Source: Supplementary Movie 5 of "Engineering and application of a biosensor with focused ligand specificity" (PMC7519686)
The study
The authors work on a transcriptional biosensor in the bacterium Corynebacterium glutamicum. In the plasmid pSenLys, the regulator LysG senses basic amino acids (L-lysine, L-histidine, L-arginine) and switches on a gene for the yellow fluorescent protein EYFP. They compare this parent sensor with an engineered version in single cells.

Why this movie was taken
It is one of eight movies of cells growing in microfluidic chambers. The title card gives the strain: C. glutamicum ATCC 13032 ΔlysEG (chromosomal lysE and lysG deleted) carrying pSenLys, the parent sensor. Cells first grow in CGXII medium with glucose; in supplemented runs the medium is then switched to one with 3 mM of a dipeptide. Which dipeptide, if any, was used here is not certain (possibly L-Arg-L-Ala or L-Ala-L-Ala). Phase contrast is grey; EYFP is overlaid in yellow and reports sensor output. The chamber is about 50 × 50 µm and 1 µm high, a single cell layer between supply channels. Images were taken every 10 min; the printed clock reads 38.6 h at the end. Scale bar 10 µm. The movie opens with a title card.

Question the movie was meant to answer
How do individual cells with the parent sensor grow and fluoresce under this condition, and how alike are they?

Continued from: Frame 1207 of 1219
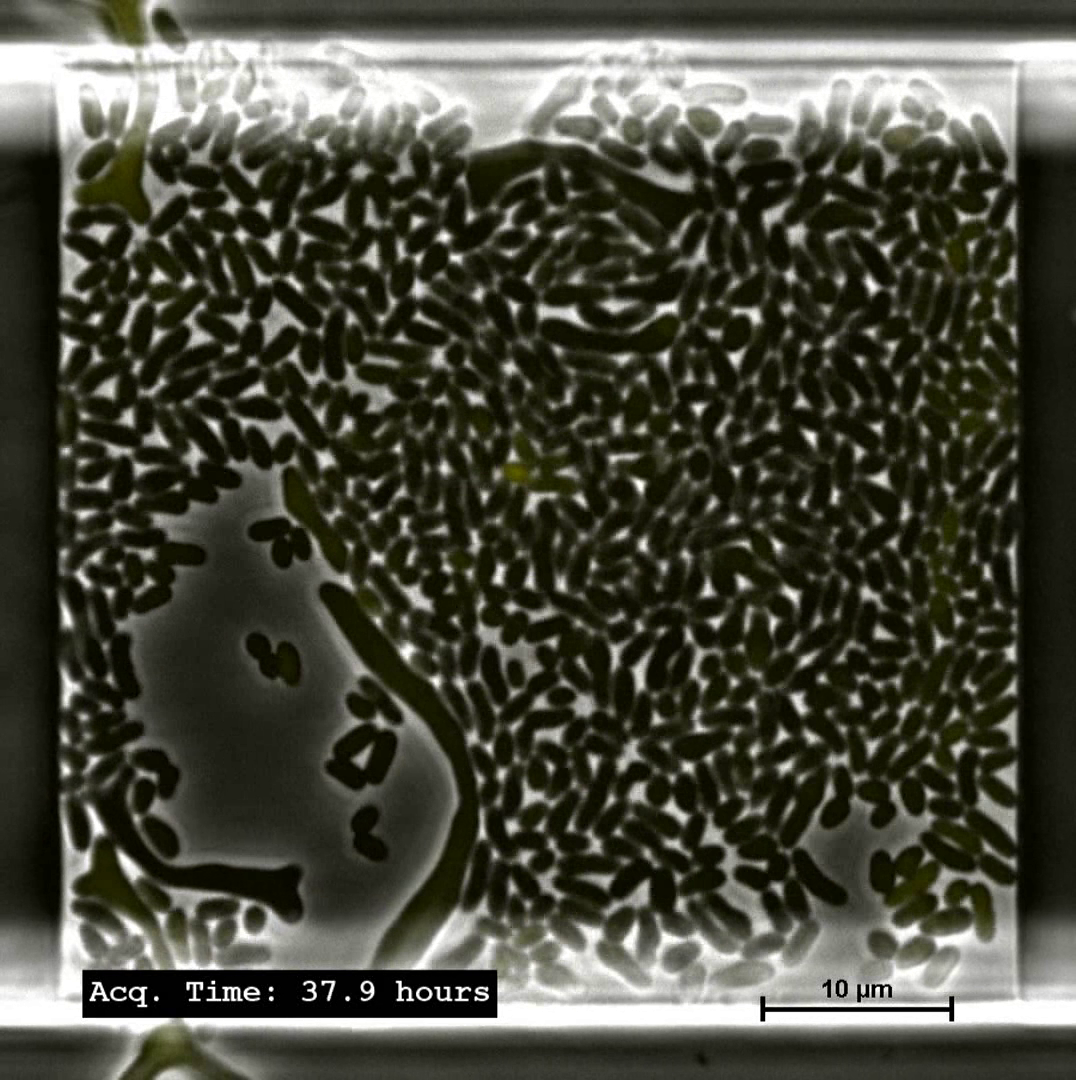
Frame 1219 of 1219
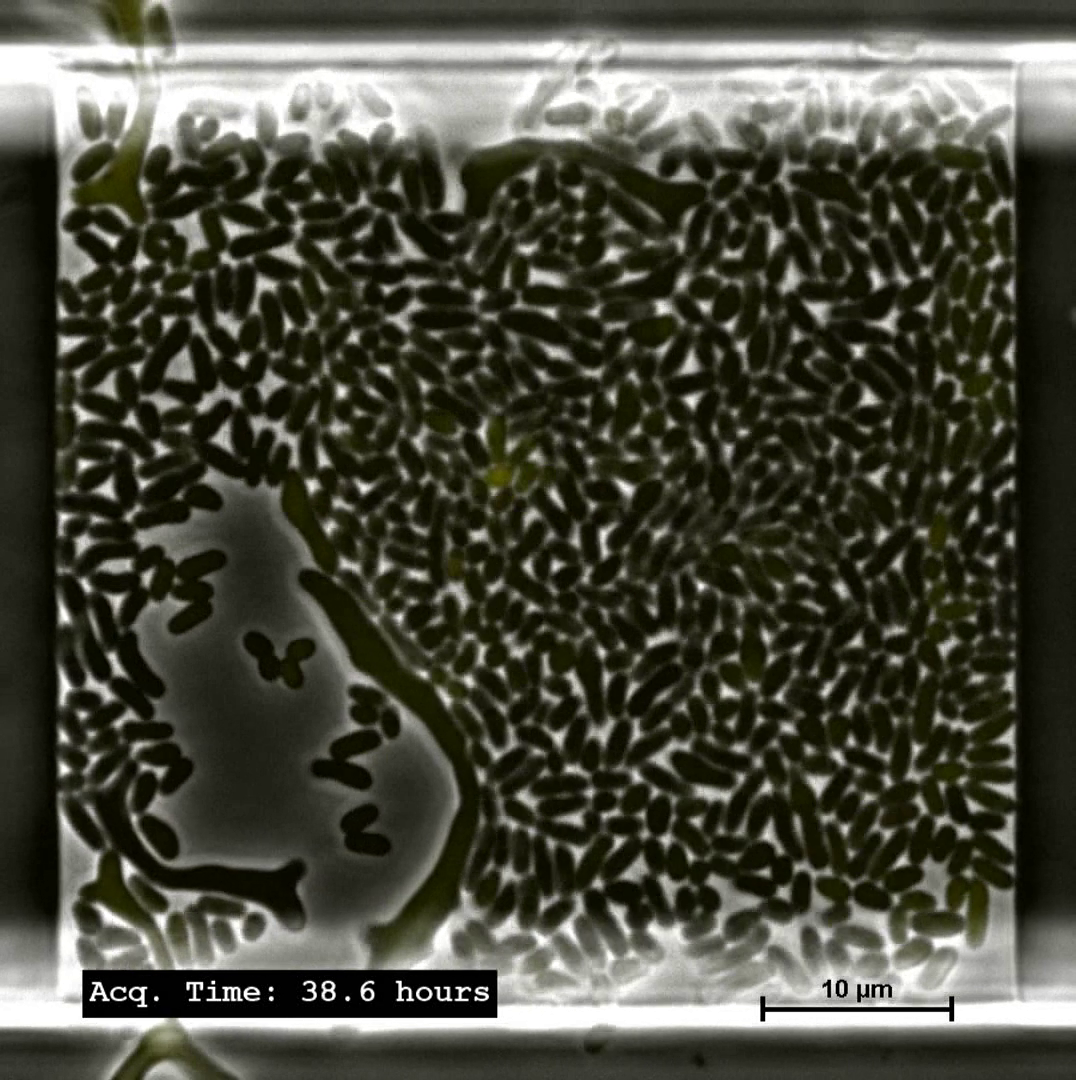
The population ends the run growing, with a low and nearly uniform EYFP level, 23.8 h after the switch to Ala-Ala. Small gaps at the channel mouths close within about 0.7 h as growth behind pushes cells outward, but the emptied pocket shrinks only slightly. It has few survivors, and the long filament screens one side from the growing layer. One pair in the pocket opens into a small V-shaped cluster by 38.6 h, suggesting that survivors still divide by snapping. The cells beneath the other filament are now shorter and more sharply outlined, so that pocket has rearranged rather than built up further.

The brightest interior cell keeps its EYFP and its small size, and touching neighbours remain weakly brighter too, as expected for a small lineage with elevated output. The branched filaments and a few cells by one wall also stay above the rest.

Parent-sensor cells are thus mostly alike: almost all stand slightly above their level on glucose, and only about one in a hundred is clearly brighter. LysG is therefore not strongly activated by Ala-Ala, but its circuit is not wholly silent either. This run alone cannot say whether alanine acts weakly on LysG or shifts basic amino acid pools.

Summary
In pSenLys, LysG activates EYFP when basic amino acids accumulate; without LysE, cells cannot readily export lysine and arginine. On glucose, separate colonies doubled in about 1.5 to 2 h, merged by 4.1 h and filled the chamber by about 8.8 h. Growth then became turnover: cells near the channels were pushed out, while interior cells shrank to a median of about 1.5 µm, probably because outer cells consumed nutrients or oxygen first. EYFP stayed at background throughout.

After the switch to Ala-Ala at 14.8 h, interior cells lengthened to about 1.9 µm by 17.3 h. From about 16 h nearly every cell gained a little EYFP, reaching a low plateau by about 18.6 h that held to the end. A few cells and small groups rose above it. Filaments, some branched, formed from about 22 h. The brightest lost its EYFP between 27.9 and 28.6 h, probably by dying. Other filaments trapped dividing cells in a pocket that emptied between 37.3 and 37.6 h.

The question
Parent-sensor cells grow well and are mostly alike: dark on glucose, then uniformly and weakly fluorescent under Ala-Ala. Frames 124 to 604 show the dark state, frames 613 to 685 the rise, and frames 685 to 1219 the plateau. Frames 730, 937 and 1207 to 1219 show the exceptions, about one cell in a hundred. Growth and shape vary more than output.

Sister movies put this in scale. The same strain given Arg-Ala or His-Ala brightens throughout, and the rise seen here is less than a tenth of that if the display settings match. A ΔlysEG pSenHis chamber given Ala-Ala shows no rise, so the weak signal here is probably parent-sensor output rather than medium fluorescence. LysG is therefore largely, but perhaps not fully, indifferent to Ala-Ala. One chamber per condition, uncalibrated fluorescence and continual cell loss limit the answer.

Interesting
First, the weak common rise. Alanine may activate LysG slightly, or Ala-Ala may enlarge basic amino acid pools. I am fairly sure of the rise and unsure of the cause. Measuring these pools, and testing free alanine and a plasmid whose LysG cannot bind effector, would separate them.

Second, thick, sometimes branched filaments appear only after the switch, and interior cells lengthen. Both also happen in the pSenHis chamber given Ala-Ala, where EYFP does not rise, so neither needs sensor output. Dipeptide, fresh medium, time or crowding could cause them. Switching to identical glucose medium, plus wall, membrane and DNA stains, would test this.

Third, several of the brightest cells hardly grow: the small interior cell at the end, the doomed filament before it failed, and one waisted cell that stays undivided from 10.5 h to at least 35 h and brightens late. Basal EYFP may simply accumulate where growth does not dilute it; inherited plasmid copy number or stress are alternatives. Tracking growth rate against EYFP with a second, constitutive reporter on the plasmid would distinguish them.

